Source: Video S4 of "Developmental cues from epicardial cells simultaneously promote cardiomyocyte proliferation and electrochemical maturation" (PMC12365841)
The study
The authors combine cardiomyocytes made from human induced pluripotent stem cells with epicardial cells, epicardial-derived cells or fibroblasts, in flat cultures and in 3D engineered heart tissues cast in fibrin gel, and test how these cell types affect cardiomyocyte proliferation and function.

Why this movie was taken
It is one of five movies, one per tissue condition, of calcium handling in engineered heart tissues after about 29-31 days of culture. This one is a control without added epicardial cells. Single panel; red is most likely the calcium-sensitive dye signal (brighter when calcium rises); the dye is not named in the main text. Flat cultures were electrically paced; pacing of this tissue is not explicitly stated. Scale bar 200 µm. Frame interval and total time are not given.

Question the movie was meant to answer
Does calcium change over time in this tissue, and if so, with what timing, size and spatial pattern?

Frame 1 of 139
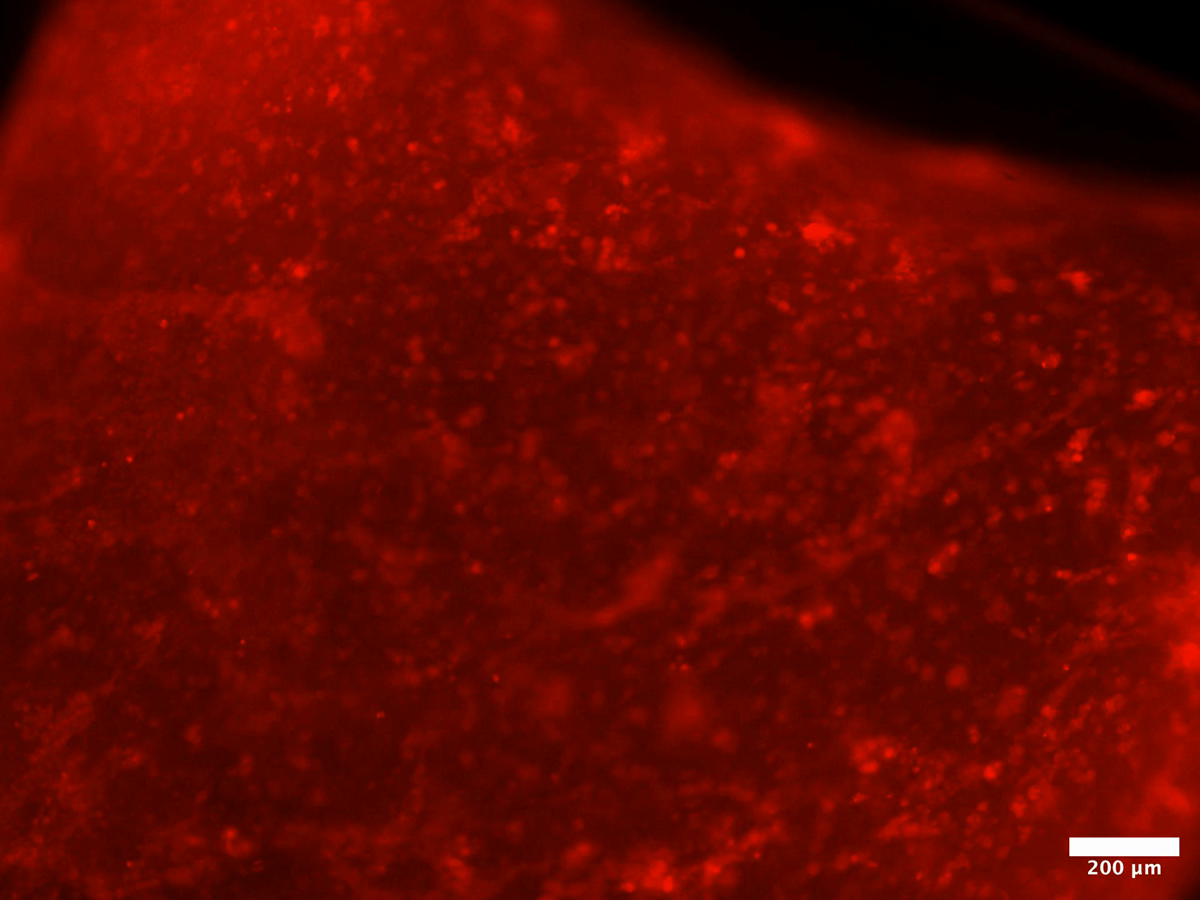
This engineered heart tissue consists of human iPSC-derived cardiomyocytes, cast in fibrin and cultured for about a month without added epicardial cells. In such cells, an action potential opens L-type calcium channels, and the entering calcium triggers further release from the sarcoplasmic reticulum through ryanodine receptors. The rise activates the myofilaments; SERCA and the sodium-calcium exchanger then clear the calcium so that the cells relax. Where gap junctions join the cardiomyocytes well, excitation crosses a tissue this size in a fraction of a second, and calcium rises nearly everywhere at once. The movie tests whether this control tissue does that, whether by its own pacemaking or by pacing, which is not stated.

Here the cells hold a modest, uneven calcium-dye signal across a dense tissue that ends at a free, curved margin. Small, roughly cell-sized bright spots stand out from a dim body, and faint oblique strands toward one side suggest some cell alignment. The spots could be cells with high resting calcium, rounded or dying cells, or cells that took up more dye, and the brighter margins may partly reflect thickness and out-of-focus light. The dim interior fits a tissue between beats, but one frame cannot separate diastole from a weak transient; later frames must set the baseline.

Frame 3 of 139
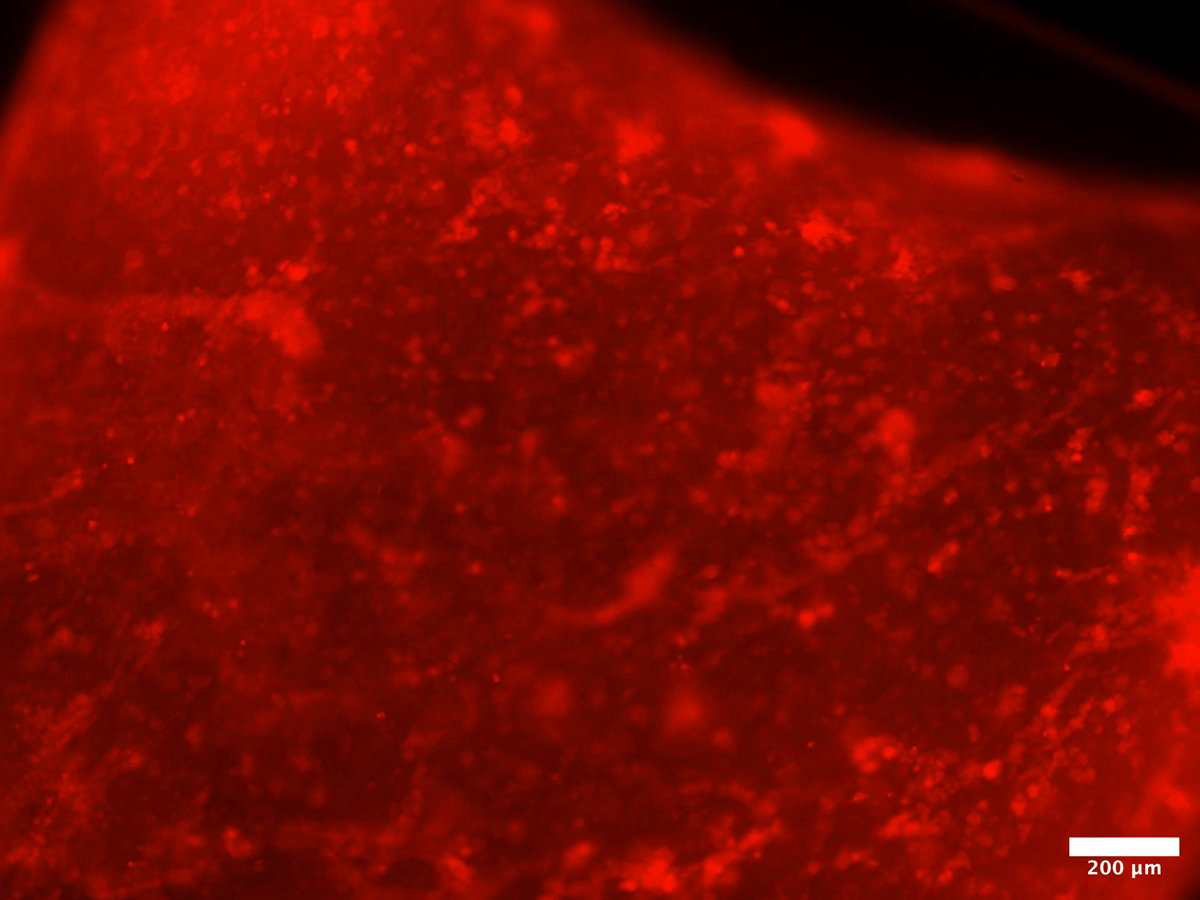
The cardiomyocytes are entering a calcium transient, probably the upstroke of one beat: entry through L-type channels and release through ryanodine receptors are outpacing SERCA and the exchanger. The dye signal climbs over both frame steps everywhere, but not in step. Tissue at the upper left and along the upper margin completes over half of its rise in the first step, while the center, lower tissue and right edge complete only about a third. The upper left therefore leads by a fraction of a frame, which could be conduction delay or a faster local upstroke.

Broad, soft patches near the free margins and a cluster beside the left edge gain most, probably groups of active cells, some below the focal plane. Many small bright spots gain little over their surroundings, so they probably lie outside the beat, as dye-rich, dying or weakly coupled cells. This mismatch also argues against a simple lamp change.

The tissue does move. Cells beside the left cluster first slip almost 20 µm back toward the tissue center while calcium is already rising, probably finishing an earlier relaxation, and are then pulled about 20 µm leftward and 13 µm downward. Contraction thus begins within about one frame of the calcium rise, and frame 1 is not mechanical rest.

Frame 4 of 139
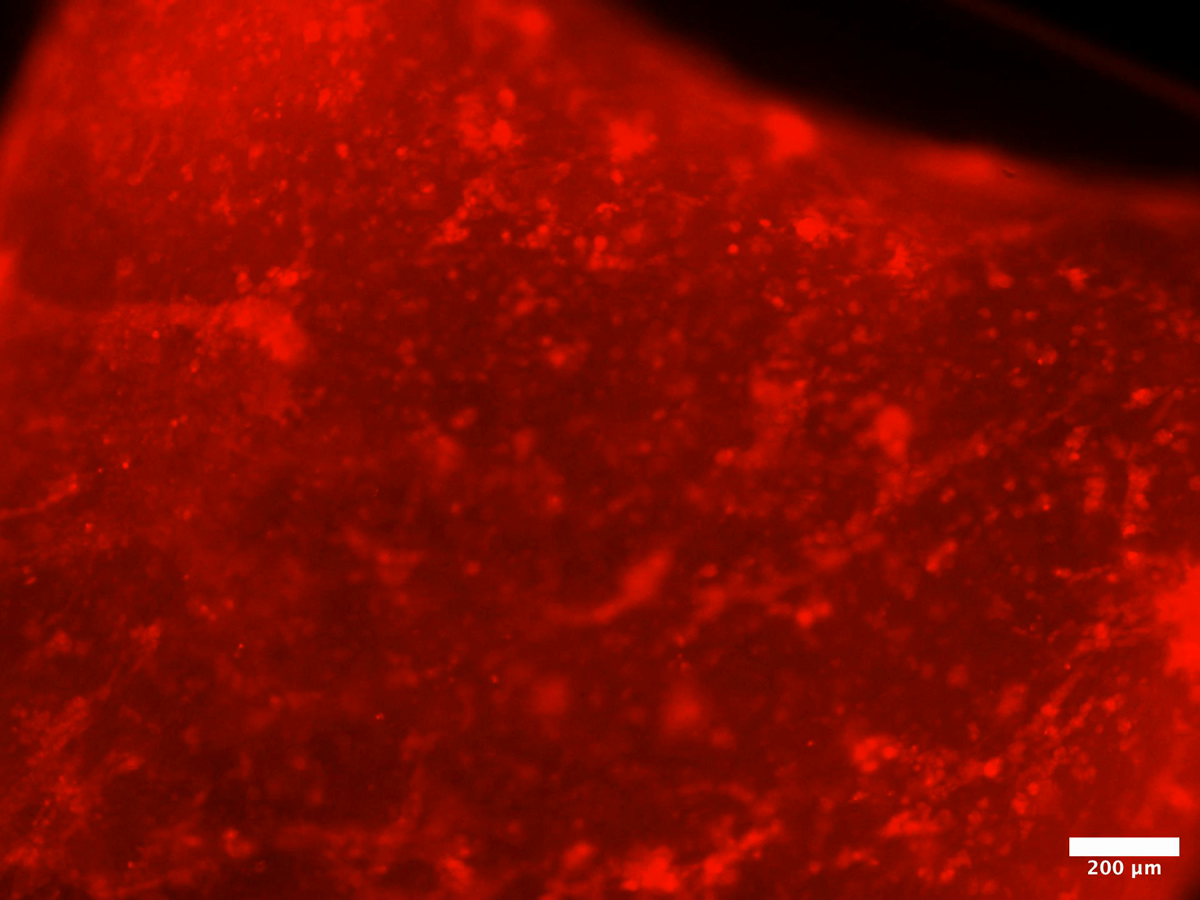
The cardiomyocytes are now contracting strongly, so this calcium rise is driving force. In heart muscle generally, calcium binds troponin C and releases the block on actin and myosin, so shortening follows shortly after calcium climbs. The pull that began in the previous frame step continues without slowing: cells beside the left cluster move another 20 µm toward the left edge and about 12 µm downward.

The pull is regional. The upper tissue is drawn leftward by roughly 10-15 µm in this step, the center by about 8 µm, and the lower and right tissue by only a few micrometers. Cells nearer the right end of the upper margin also shift slightly upward while those on the left move down, so the motion is not a uniform stage drift. It probably reflects stronger shortening near the left edge, with more distant tissue being tugged along.

Calcium still rises everywhere, least in the upper left, which is leveling off first, and there is no decay yet. Because cells are moving through the focal plane, small local brightness changes no longer report calcium cleanly.

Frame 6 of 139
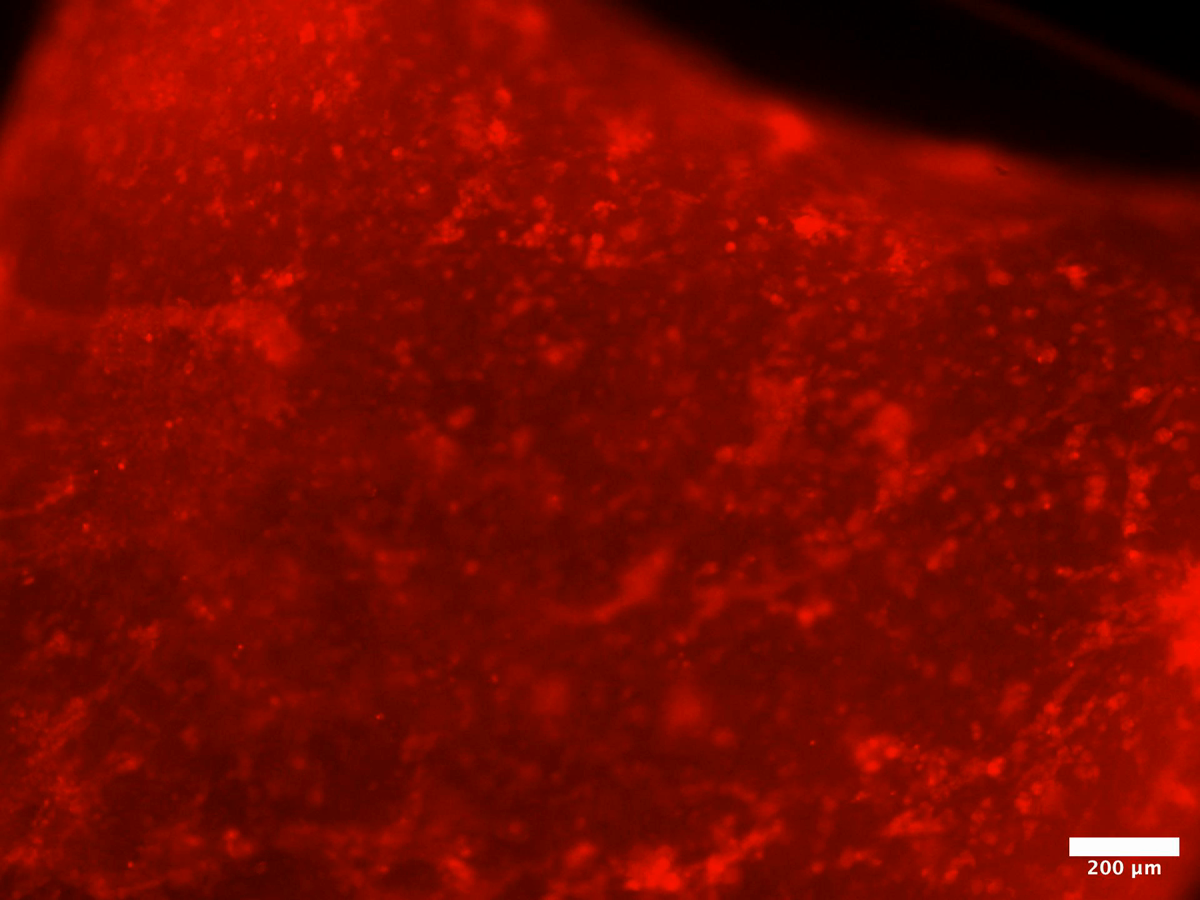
The cardiomyocytes have passed the calcium peak and begun clearing calcium, so uptake by SERCA and extrusion by the sodium-calcium exchanger probably now exceed entry and release. The turn is not simultaneous. In the first frame step the upper left and the left cluster already dim while the center, lower tissue and right edge still brighten slightly; only in the second step does the signal fall everywhere. The region that led the upstroke thus also leads the decay, as a conducted beat would produce, although regional differences in calcium handling remain possible. Because the nearly still lower tissue dims too, motion out of focus cannot explain the whole drop. Many compact bright spots barely fade, which strengthens the view that they lie largely outside the beat.

Force has not yet visibly released. Cells beside the left cluster are pulled about 10 µm further toward the left edge by frame 5 and then hold there. In heart muscle generally, shortening outlasts the calcium peak because crossbridges and troponin C respond with a delay, and the same lag of one to two frames appears here. The signal is still falling, so diastolic level and full decay time remain unread.

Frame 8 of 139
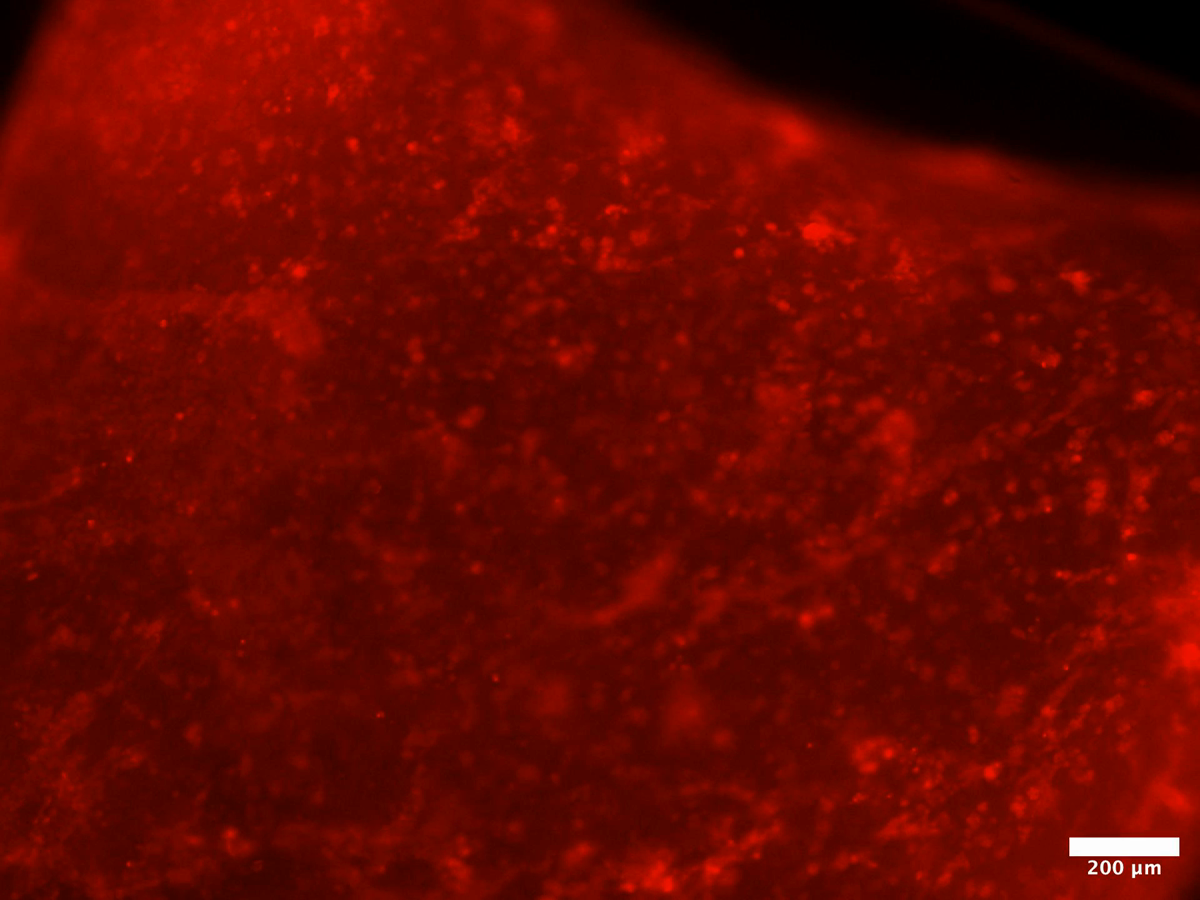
The cardiomyocytes relax mechanically: as calcium falls, it probably leaves troponin C, crossbridges detach, and the stretched tissue recoils. Cells beside the left cluster, which were pulled toward the left edge and downward, now return about 33 µm to the right and 20 µm up. Cells near the upper margin move back less, roughly 24 µm, and the lower tissue barely moves. This retraces the earlier regional pull, so it supports a real contraction rather than drift. The recoil is faster in the second frame step than the first, as crossbridge tension gives way.

Calcium clearance continues throughout. The left cluster, the patches right of center and the right edge dim further, and so does the nearly still lower tissue, while many compact spots stay bright. Relaxation therefore trails the calcium peak by about two frames, the usual order in heart muscle.

Frame 8 closely matches frame 1 in both calcium signal and tissue position, with cells beside the cluster still short of full recoil. The tissue has thus returned to the same phase of its cycle in seven frames, with no visible gain in the lowest calcium level.

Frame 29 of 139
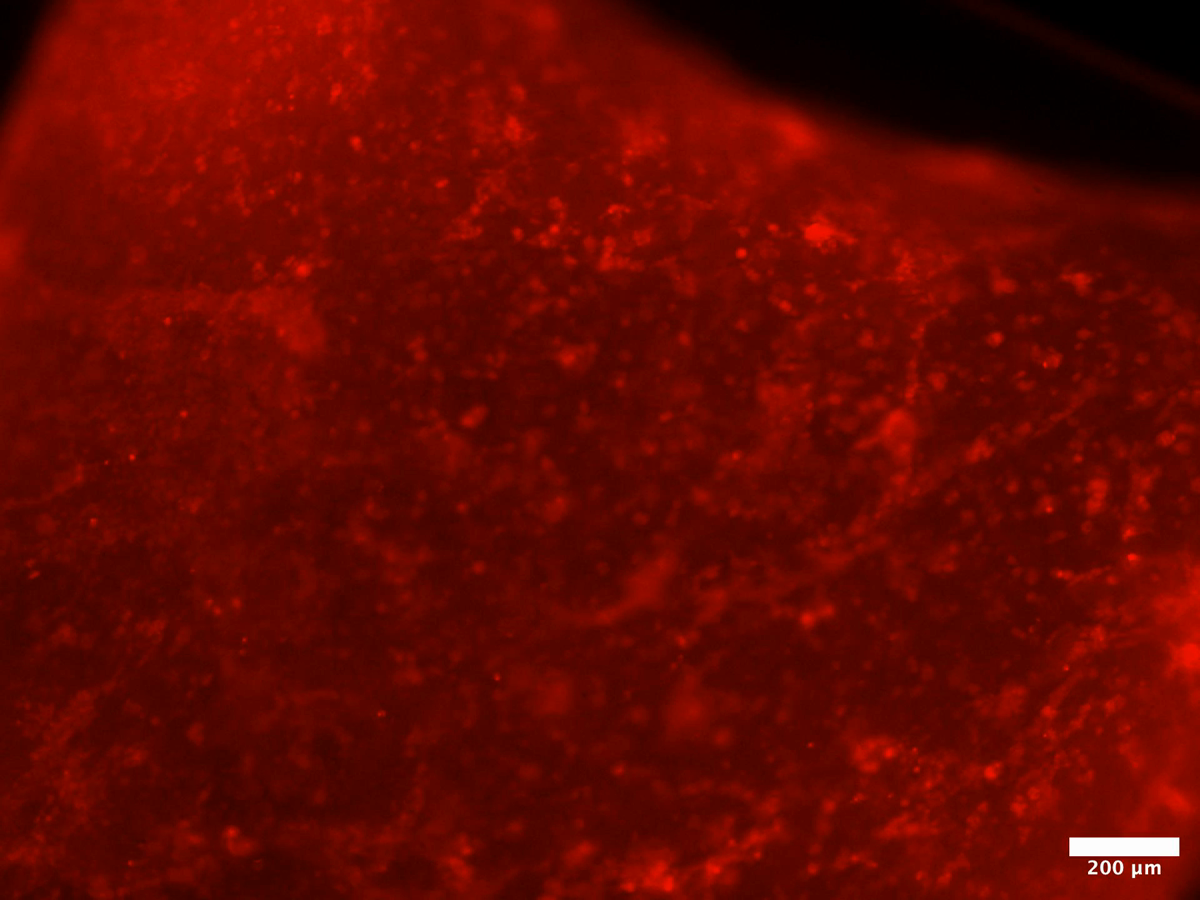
The cardiomyocytes are beating repetitively, and frame 29 finds the tissue back near the relaxed, low-calcium state of frame 8, three beats later. The latest beat takes seven frames, trough to trough: calcium rises over three frames, peaks at frame 25, and falls over the next four. The asymmetry fits abrupt release through ryanodine receptors followed by slower clearance by SERCA and the exchanger. The same regions gain most again: the left cluster, upper margin and right edge. Cells beside that cluster are pulled about 50 µm toward the left edge, furthest around frame 26, then recoil, so force still trails calcium. Similar trough levels argue against progressive diastolic calcium loading. The signal shows no flat diastole, so the next beat begins before clearance has leveled off.

Some cells follow a slower program. From about frame 17 a thin strand roughly 200 µm long, right of center, brightens along its length and stays bright through whole beats, while a few compact spots nearer the right edge fade. In its shape the strand suggests a residual non-myocyte, perhaps fibroblast-like, but it could also be a file of weakly coupled cardiomyocytes.

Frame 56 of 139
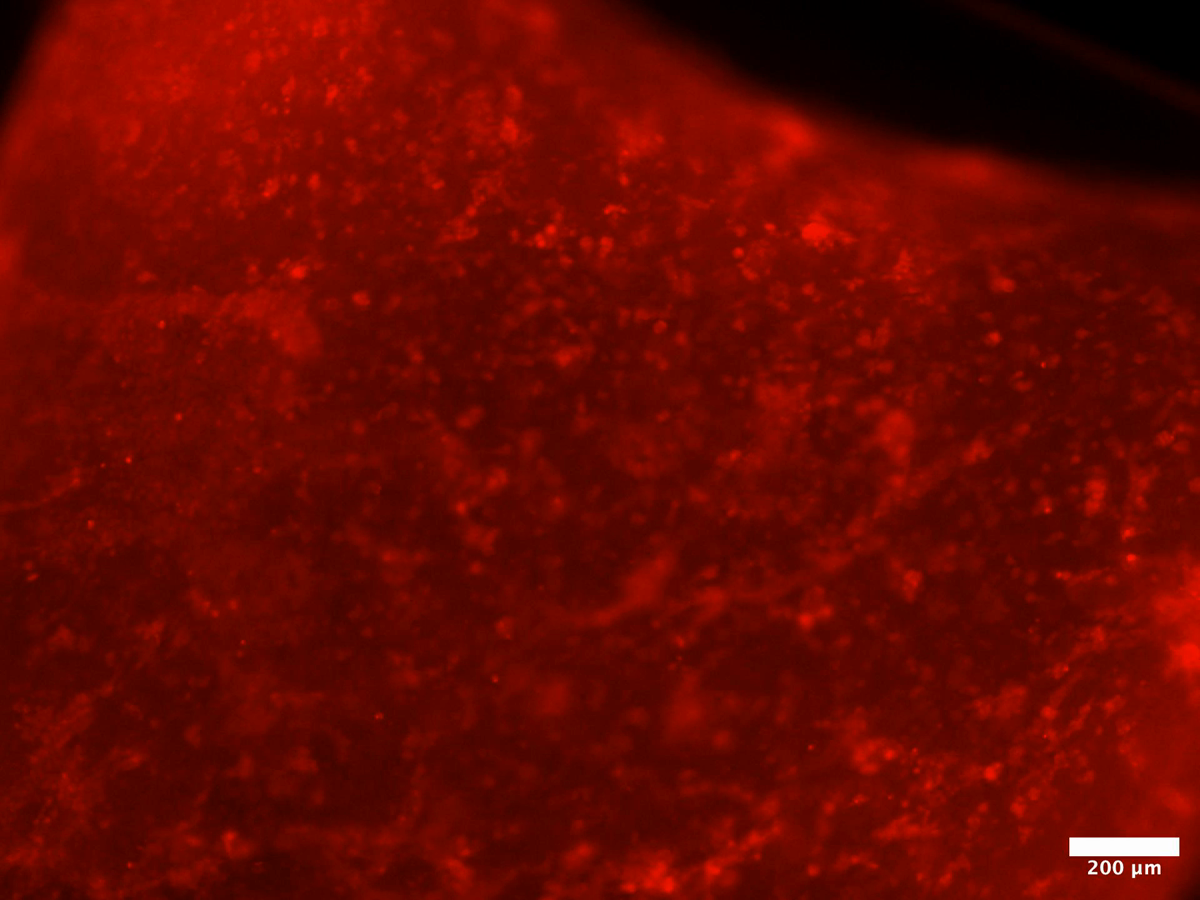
The cardiomyocytes keep beating with essentially the same calcium cycle, so the tissue is in steady rhythm. Calcium again rises steeply within two to three frames, peaks around frames 52-53, and falls by frame 56, near the level of earlier troughs. This peak comes 28 frames after the previous observed one, four beats of about seven frames. Restored troughs and similar peaks suggest that SERCA and the exchanger remove about as much calcium as enters and is released, with no obvious diastolic loading or weakening.

Contraction also repeats. Cells by the left cluster are pulled about 50 µm toward the left edge, furthest around frame 54, one to two frames after the calcium peak, and are still recoiling in frame 56. One beat earlier, full recoil came only as the next calcium rise began, so mechanical rest is very brief. The upper left again peaks about half a frame before the right edge and lower tissue, which could be conduction.

The slow signals turn over. The strand right of center has faded by frame 43, while a pair of compact cells in the center lights by frame 36 and a cell just right of the left cluster by frame 43. All three outlast several beats, so they are not driven by the shared transient.

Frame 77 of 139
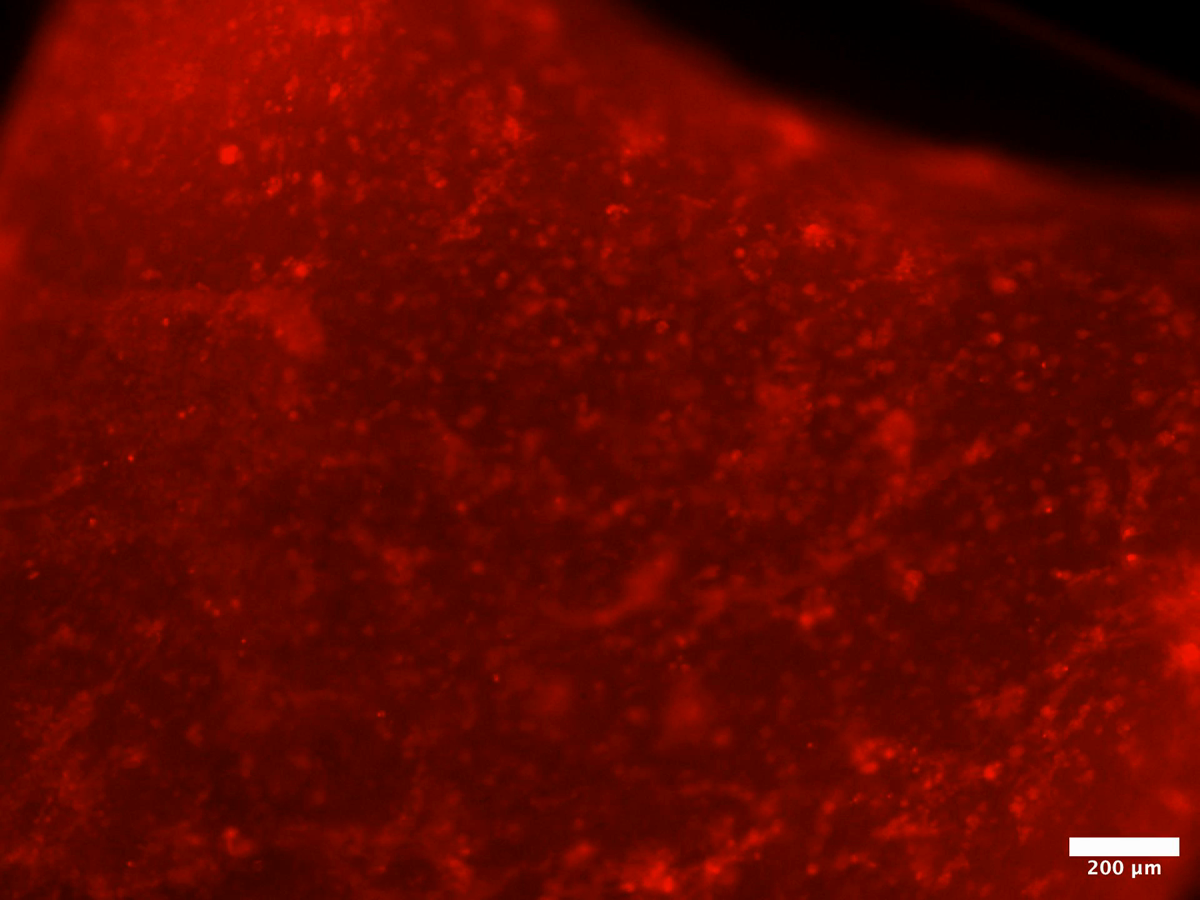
The cardiomyocytes keep the same rhythm while further cells switch slow calcium signals on and off. The tissue-wide transient again peaks around frame 73, three beats after the last observed peak, and returns to a similar trough by frame 77. Tissue beside the left cluster is again pulled about 50 µm, furthest near frames 74-75, so calcium handling and force look stable.

A compact, roughly cell-sized body in the upper left becomes bright between frames 63 and 70 and brightens further through the whole cycle to frame 77. It moves with the contracting tissue, so it is probably an embedded or attached cell rather than floating debris. Meanwhile, several compact spots in the upper center, bright at frame 56, have faded, as have the central pair and the cell right of the left cluster. Most compact spots persist, so dye-rich or dying cells may account for many of them, but the changing ones probably report slow, asynchronous calcium rises in poorly coupled cardiomyocytes or residual non-myocytes. Human iPSC cardiomyocytes themselves have a functional store released by IP3 receptors (PMC3069979), so such a signal alone does not identify the cell. Calcium overload in an injured cell, or a focus shift for some spots, remains possible.

